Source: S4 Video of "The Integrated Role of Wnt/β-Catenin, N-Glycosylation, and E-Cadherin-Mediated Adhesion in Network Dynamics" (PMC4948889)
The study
The authors build a numerical model linking Wnt/β-catenin signalling, protein N-glycosylation and E-cadherin adhesion, and test it in MDCK (canine kidney epithelial) cells with protein assays and scratch-wound migration assays.

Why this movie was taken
It is one of four conditions (with or without Wnt3a, with or without inhibitor). Here the cells had Wnt3a conditioned medium, which activates the pathway, plus ICG-001 (10 µM), a small molecule that blocks β-catenin/CBP-dependent transcription. MDCK II-G cells carry GFP-tagged E-cadherin, a cell-cell adhesion protein (shown in grey). After about 3 days of treatment the confluent sheet was scratched with a pipette tip; the field shows the leading edge of the sheet beside the scratch. Single panel, spinning-disk confocal, 10X objective, one frame every 30 min; printed clock 00:00 to 14:30 (h:min). Scale bar 100 µm.

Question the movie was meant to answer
How do the sheet edge and the cells behind it move after scratching under this treatment, in speed, direction and coordination between neighbours?

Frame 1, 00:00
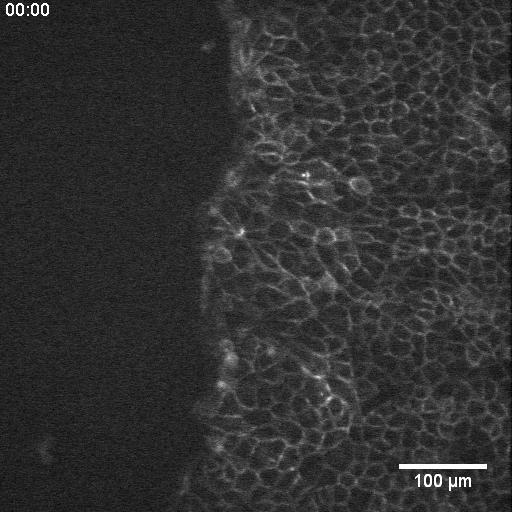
This epithelial sheet is held together by E-cadherin, whose extracellular domains bind between neighbours while its tail, through β- and α-catenin, couples junctions to contractile actin. β-Catenin also carries Wnt signals to the nucleus, so adhesion and transcription draw on the same protein. Here Wnt3a should stabilise β-catenin while ICG-001 blocks its CBP-dependent output; the model being tested links that output to N-glycosylation, which in turn tunes E-cadherin adhesion. In MDCK cells generally, Wnt3a raises the glycosylation enzyme DPAGT1 and E-cadherin's complex N-glycans, and lightly glycosylated E-cadherin goes with more mature junctions (PMC4038253). In MDCK sheets generally, a scratch frees one side of the border cells, which extend lamellipodia and pull on followers through their junctions. The movie asks how fast, how straight and how jointly these cells move.

At the start the sheet is still cohesive: E-cadherin-GFP outlines nearly every cell, with no gaps opening between neighbours. Deep cells are compact polygons, roughly 20 µm across, as expected of a confluent monolayer. Many cells within about 100–150 µm of the wound are larger or elongated, and several borders converge on one bright junctional point near the margin, suggesting local tension or distortion from the scratch. The uneven edge carries blurred, rounded bright bodies, probably damaged or lifted cells. The free margin lacks a sharp E-cadherin line, consistent with lost partners, though faint lamellipodia could go undetected. One frame cannot show whether migration has begun.

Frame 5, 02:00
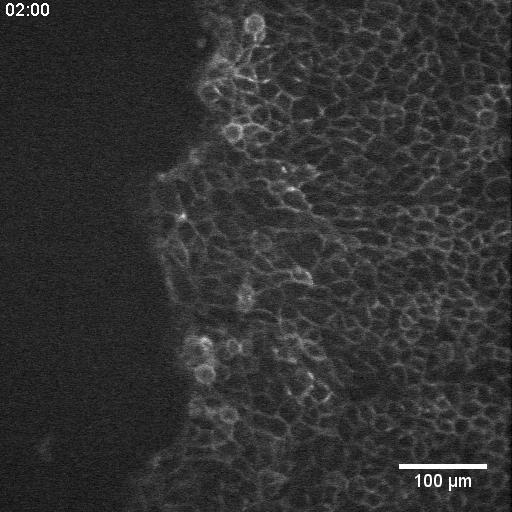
The sheet is now advancing as a connected layer, with no lag visible since imaging began. Border cells probably crawl on lamellipodia: ahead of the outlined cells at the bulge tip lies a very faint fringe about 25 µm wide, probably a flat protrusion seen through sparse E-cadherin-GFP on its membrane. Junctions then transmit the pull to followers. The bright junctional point near the margin travelled about 65 µm woundward in steady steps, roughly 33 µm/h, while debris in the open wound stayed put, ruling out stage drift.

Puncta about 90 µm behind the edge moved only about 25 µm, so tissue between the two stretched. Cells there have spread, and those farther back lengthen toward the bulge, yet E-cadherin contacts persist and no gaps open. Advance also varies along the border: the central bulge gained about 65 µm, but the upper flank and the recess below the bulge only about 30 µm, so coordination is local so far. Without the other conditions, none of this can be assigned to ICG-001.

Some blurred edge bodies now resolve as rounded, E-cadherin-outlined cells carried with the sheet; they could be dividing, crowded or partly lifted.

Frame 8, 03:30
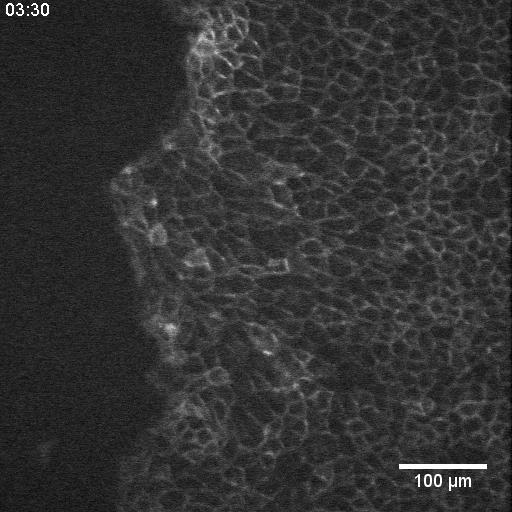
The sheet is still closing the wound as one connected layer, and cells at the bulge tip have filled in behind their own protrusion. Their outlined front gained about 45 µm in 1.5 h (roughly 30 µm/h), but the faint fringe that lay ahead of it advanced only about 30 µm before outlined cells replaced it by 03:00–03:30. That is what crawling on a lamellipodium would produce, though the fringe carries no actin label. The margin just below the bulge gained 30–40 µm, so coordination now spans a broader front, and the recess gained nearly 30 µm. The flank above gained about 20 µm; its small, crowded cells keep bright E-cadherin borders, perhaps because they have spread less or pile up in depth.

The bright junctional point slowed, covering about 32–35 µm woundward in shrinking steps, so its steady 33 µm/h did not persist. The outlined front pulled ahead of it, consistent with front cells flattening. A bright junction well behind moved only about 13 µm. Between them, cells are drawn out along the direction of travel, yet no gaps open. Adhesion is therefore holding under strain, although contacts could still be remodelling. Deeper cells stay compact but drift woundward at about 7 µm/h, so visible stretching is concentrated toward the front.

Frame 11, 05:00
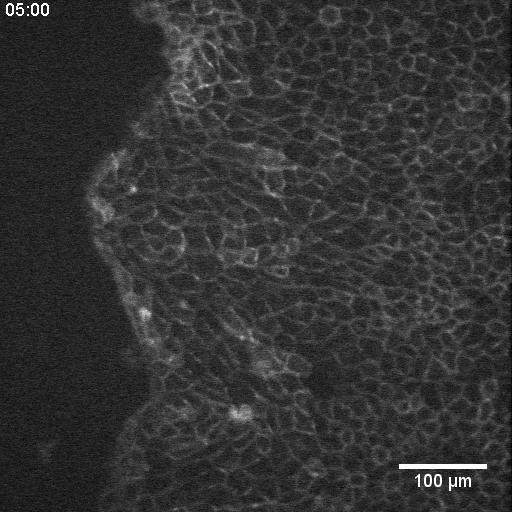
The sheet edge is moving more evenly now, because the leading bulge has slowed while the lagging flank catches up. The bulge front gained about 25–28 µm in 1.5 h (roughly 17–18 µm/h). The bright junctional point behind it again took shrinking woundward steps, and a bright body on the lower margin kept a steady 19–20 µm/h. The upper flank advanced about 30 µm, and more than 40 µm where it meets the bulge, so it now matches or outpaces the bulge and its earlier lag was not a fixed inability to move.

Cells fan back from the bulge in elongated rows that reach deeper than before, suggesting that followers are being recruited through intact junctions, though they may also crawl by themselves. No gaps open. The recess below the bulge still advances, but at about 11 µm/h it is falling behind, and cells beside it slant toward the bulge, so local direction still varies. The margin between them has straightened, perhaps under actin-cable tension, which E-cadherin cannot show. Some blurred cells behind the front now show clear polygonal borders, consistent with piled-up cells flattening into the layer.

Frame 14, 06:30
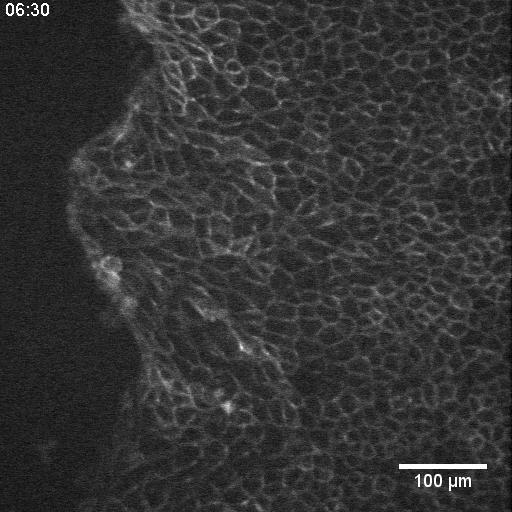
The sheet is still closing the wound, but much of the motion near the edge now runs along the margin, and the upper flank advances faster than the bulge. The bulge front gained only about 20–25 µm in 1.5 h (roughly 15 µm/h), the upper flank about 30 µm. Just behind the bulge front, the bright junctional point nearly stopped moving woundward and slid almost 30 µm along the edge toward the upper flank. Rounded E-cadherin-rich cells on the lower margin travelled diagonally toward the bulge, covering about 35 µm woundward and at least as far along the edge. Debris in the wound stayed put, so this is true tissue flow.

The upper shoulder also advanced, broadening the bulge. Border cells may be steering sideways, or tension along the curved margin and its junctions may be pulling them; E-cadherin cannot separate these. Below the bulge, elongated cells form slanting strands aimed toward it, so neighbours share a direction locally, while the recess slows to about 7 µm/h. Deeper cells stay polygonal and no gaps open, suggesting adhesion tolerates this shear. Speed and heading therefore still differ between regions.

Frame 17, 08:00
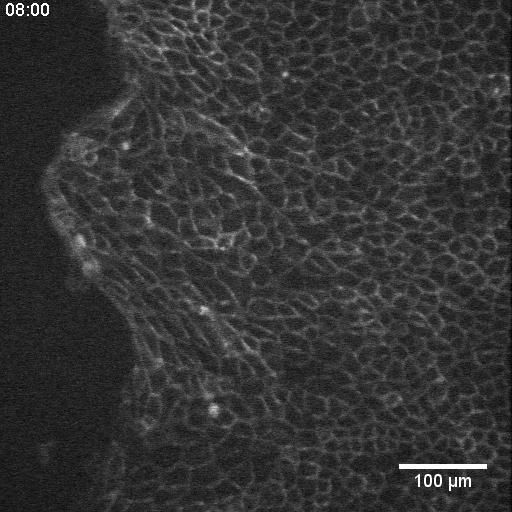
The bulge is veering toward the upper flank as it advances, and the flank has dropped back to a similar or slightly slower pace. The bulge front gained about 25–30 µm in 1.5 h (roughly 18 µm/h), so its slowing has levelled off. The bright junctional point again slid along the edge, about 20 µm, with almost no woundward gain, so the sideways flow is sustained.

The upper flank gained about 20 µm, and the notch between it and the bulge moved woundward and toward the bulge. Stretched, E-cadherin-bright cells run back from this notch, probably where two differently directed streams press or shear together.

Below, edge-borne rounded cells again moved diagonally, outrunning a bright marker near the recess (about 15 µm woundward). Cells between now form longer, better-aligned strands, as expected if pull passes through their junctions, though active alignment could contribute. No gaps open. The recess barely advances, so neighbours share direction within streams, not across the whole sheet.

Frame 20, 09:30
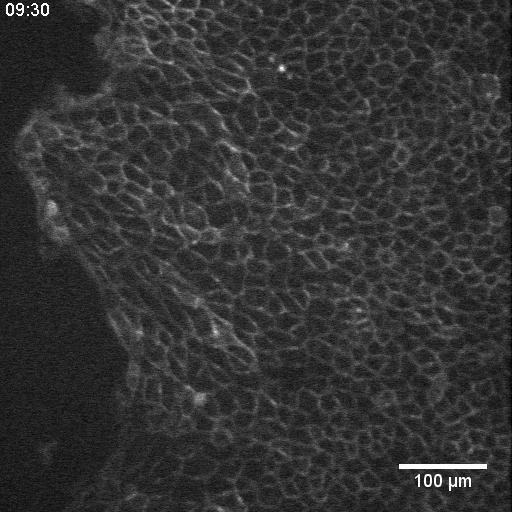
The bulge is swinging toward the upper flank and squeezing the wound pocket between them, so this part of the sheet is closing partly from the side. Its front gained about 30 µm woundward in 1.5 h (roughly 20 µm/h), and its tip shifted at least as far along the edge. The upper flank has slowed, gaining only about 15 µm and almost nothing after 09:00, so the convergence is mostly the bulge's doing; the notch keeps the two fronts joined.

Behind the notch and inside the bulge, many cells look more polygonal, with shorter, clear E-cadherin borders. They have probably relaxed or exchanged neighbours as the streams met; crowding could also do this.

The lower margin is still under directed flow: its rounded cells travelled diagonally at about 32 µm/h, more than twice the pace of the bright marker near the recess, and the strands between stay elongated. No gaps open, so junctions accommodate both stretch and convergence. The faint, flat cells below the recess also appear to spread into the wound.

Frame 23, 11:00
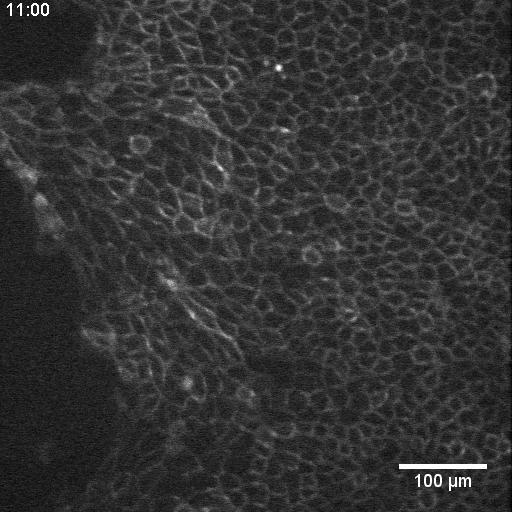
The bulge is still carrying the closure, while the regions around it have changed roles. Its front advanced at roughly 25 µm/h until it left the field by 10:30, so later speed cannot be read. Its upper side moved about 25–30 µm toward the upper flank. That flank's own edge hardly gained after 10:00, and its cells look more polygonal, so the pocket is now closing mainly through bulge widening and notch filling.

On the lower margin, the rounded bodies slowed to about 11 µm/h. The bright strand of stretched cells behind them moved diagonally at about 20–25 µm/h, so followers are catching up rather than being simply towed. They may crawl themselves, or the bodies may sit loosely on the layer. Near the recess, the margin pushed out 20–30 µm as a second small bulge, perhaps a new leader group.

Sharply ringed round cells, including a new one inside the bulge, are probably rounding for mitosis, though extrusion is possible. No gaps open.

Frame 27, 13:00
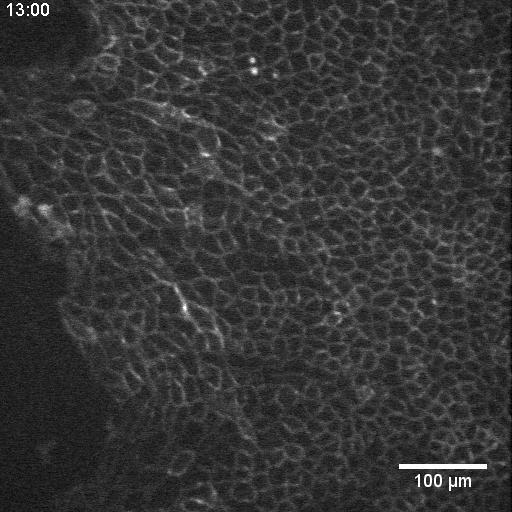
The lower margin's flow toward the upper flank has stalled, and the second small bulge now leads there. The rounded edge bodies not only stopped but slipped back along the margin, the foremost by about 30 µm and the next by about 14 µm, while much of the layer beside them changed place little. The front of the bright strand behind them held its place while its rear closed up by about 25–30 µm, so its catch-up was brief. Loss of pull from ahead could explain this, but the slip looks more like bodies loosely attached to the layer than a retreat of the sheet.

The second bulge gained about 22–25 µm woundward and a similar distance along the edge, mostly by 12:00, then paused. Its followers kept clear E-cadherin borders, supporting a new leader group. The main bulge filled only another 20 µm or so of the pocket, more slowly than before.

Cells deeper in the upper sheet moved roughly 10–25 µm woundward, so followers still advance; two bright puncta there moved by different amounts and drew together, so they may not be fixed to single cells. No gaps open. Earlier ringed cells are no longer recognisable and others have appeared, which fits mitotic turnover, but I cannot trace daughters.

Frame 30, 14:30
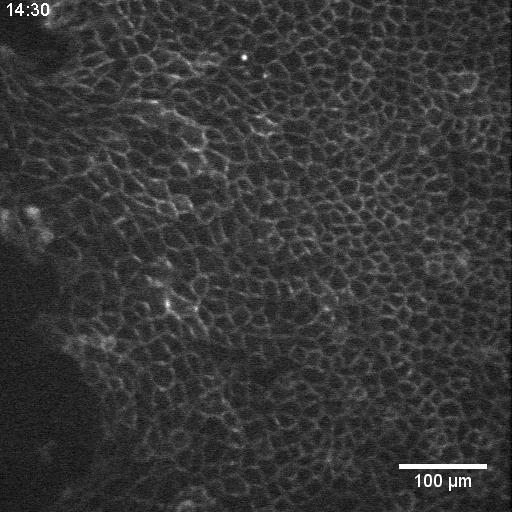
The sheet's advance has revived on both flanks and now points more directly into the wound. The upper flank surged about 50 µm near its front, mostly after 13:30, so its stall since about 09:00 was a pause. The main bulge gained another 20 µm or so from the opposite side, and the joined fronts are narrowing the pocket.

The lower margin's rounded bodies resumed woundward motion at about 8–9 µm/h. The bright junction in the strand behind them moved about 19 µm woundward, almost all by 14:00, with little travel along the edge. The strand is breaking into shorter borders among more polygonal cells, probably as tension relaxes or neighbours rearrange. The second bulge resumed and gained about 30 µm (20 µm/h), its pointed tip now turned away from the upper flank, with large, spread cells beside it.

Two ringed round cells near the second bulge and the recess at 13:30 had lost their sharp rings by 14:00, consistent with mitotic rounding. Cells far behind the edge are now smaller and about 15–25% denser than at the start, from division or inflow, so the sheet is not being thinned out to cover the wound.

No gaps open: cohesion persists to the end, but speed and heading stay regional. ICG-001's contribution still needs the other conditions.

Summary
E-cadherin joins neighbouring cells and, through catenins, links their contractile actin, so pull at a wound edge can spread into the sheet. β-Catenin serves both these junctions and Wnt transcription.

The sheet was cohesive at 00:00 and moving by 02:00, when a faint fringe, probably a lamellipodium, fronted the central bulge. The bulge advanced about 30 µm/h until 03:30, slowed to 15–18 µm/h, then regained 20–25 µm/h from 08:00 until it left the field by 10:30. Followers elongated in rows behind it, while compact deep cells drifted woundward at about 5–8 µm/h throughout. From 05:00 to 09:30 the flow near the edge turned along the margin: the bulge veered toward the upper flank while cells below formed slanting strands. The upper flank paused from about 09:00, and a second bulge grew near the recess from 09:30. The lower flow stalled by 13:00, then woundward advance revived by 14:30, as the joined fronts narrowed the pocket. No gaps were seen, so junctions probably remodelled while holding. Lamellipodia are likely motors, but actin is unlabelled.

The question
The movie answers partly. The edge advances without lag after imaging begins, but unevenly: averaged along the margin it moved about 21 µm/h up to 03:30 and 14 µm/h from 03:30 to 08:00. Between 00:00 and 08:00 the bulge front gained roughly 170–180 µm (about 22 µm/h), the recess below only about 90 µm, nearly all by 05:00. Direction is mainly woundward at first (00:00–03:30), oblique and partly along the margin by 08:00, and mixed at 11:00–14:30. Neighbours move together as cohesive streams, but the streams differ in speed and heading. Early on, cells near the edge move two to three times as fast as deep ones; by the end the difference is small. Frames 03:30, 08:00 and 11:00 show this best. Single-cell persistence was not measured. In the companion movies, the margin averaged about 37–41 µm/h over the first 2 h without ICG-001 (with and without Wnt3a) and about 24 µm/h with ICG-001 alone, against 22 µm/h here; both uninhibited margins had nearly or wholly left the field by about 08:00. This suggests that ICG-001 slows the edge and that Wnt3a does not rescue it. Uneven bulges and cohesion appear in the other movies too. One field per condition cannot establish an effect, nor show that adhesion or glycosylation is the cause.

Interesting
1. The bulge turns sideways and narrows the pocket beside it (08:00–14:30). Cells may sense the opposing flank, or a contractile margin may pull the notch forward; in other MDCK gaps, concave edges close by purse-string and convex ones by crawling (PMC12527913). The turning is clear; its cause is not. Image actin and myosin, then laser-cut the notch margin.

2. A second bulge grows as the first stream's lower flow weakens (09:30–12:00), pauses, and resumes after 13:00. Leadership may pass to new cells when pull from the old stream falls; in other MDCK sheets new leaders form beyond the reach of an existing leader's force, after followers pull on them (PMC6110746). Confidence is moderate for the timing and low for causation. Combine traction-force imaging with ablation of first-bulge leaders and see whether new bulges appear sooner.

3. E-cadherin-bright stretched strands form behind the notch and lower margin, then break into shorter borders among polygonal cells (08:00–14:30). Tension may concentrate E-cadherin before neighbours rearrange, but overlapping membranes could also look bright. Confidence is low to moderate. Use confocal z-stacks, an E-cadherin tension sensor and junction tracking, comparing all four treatments.

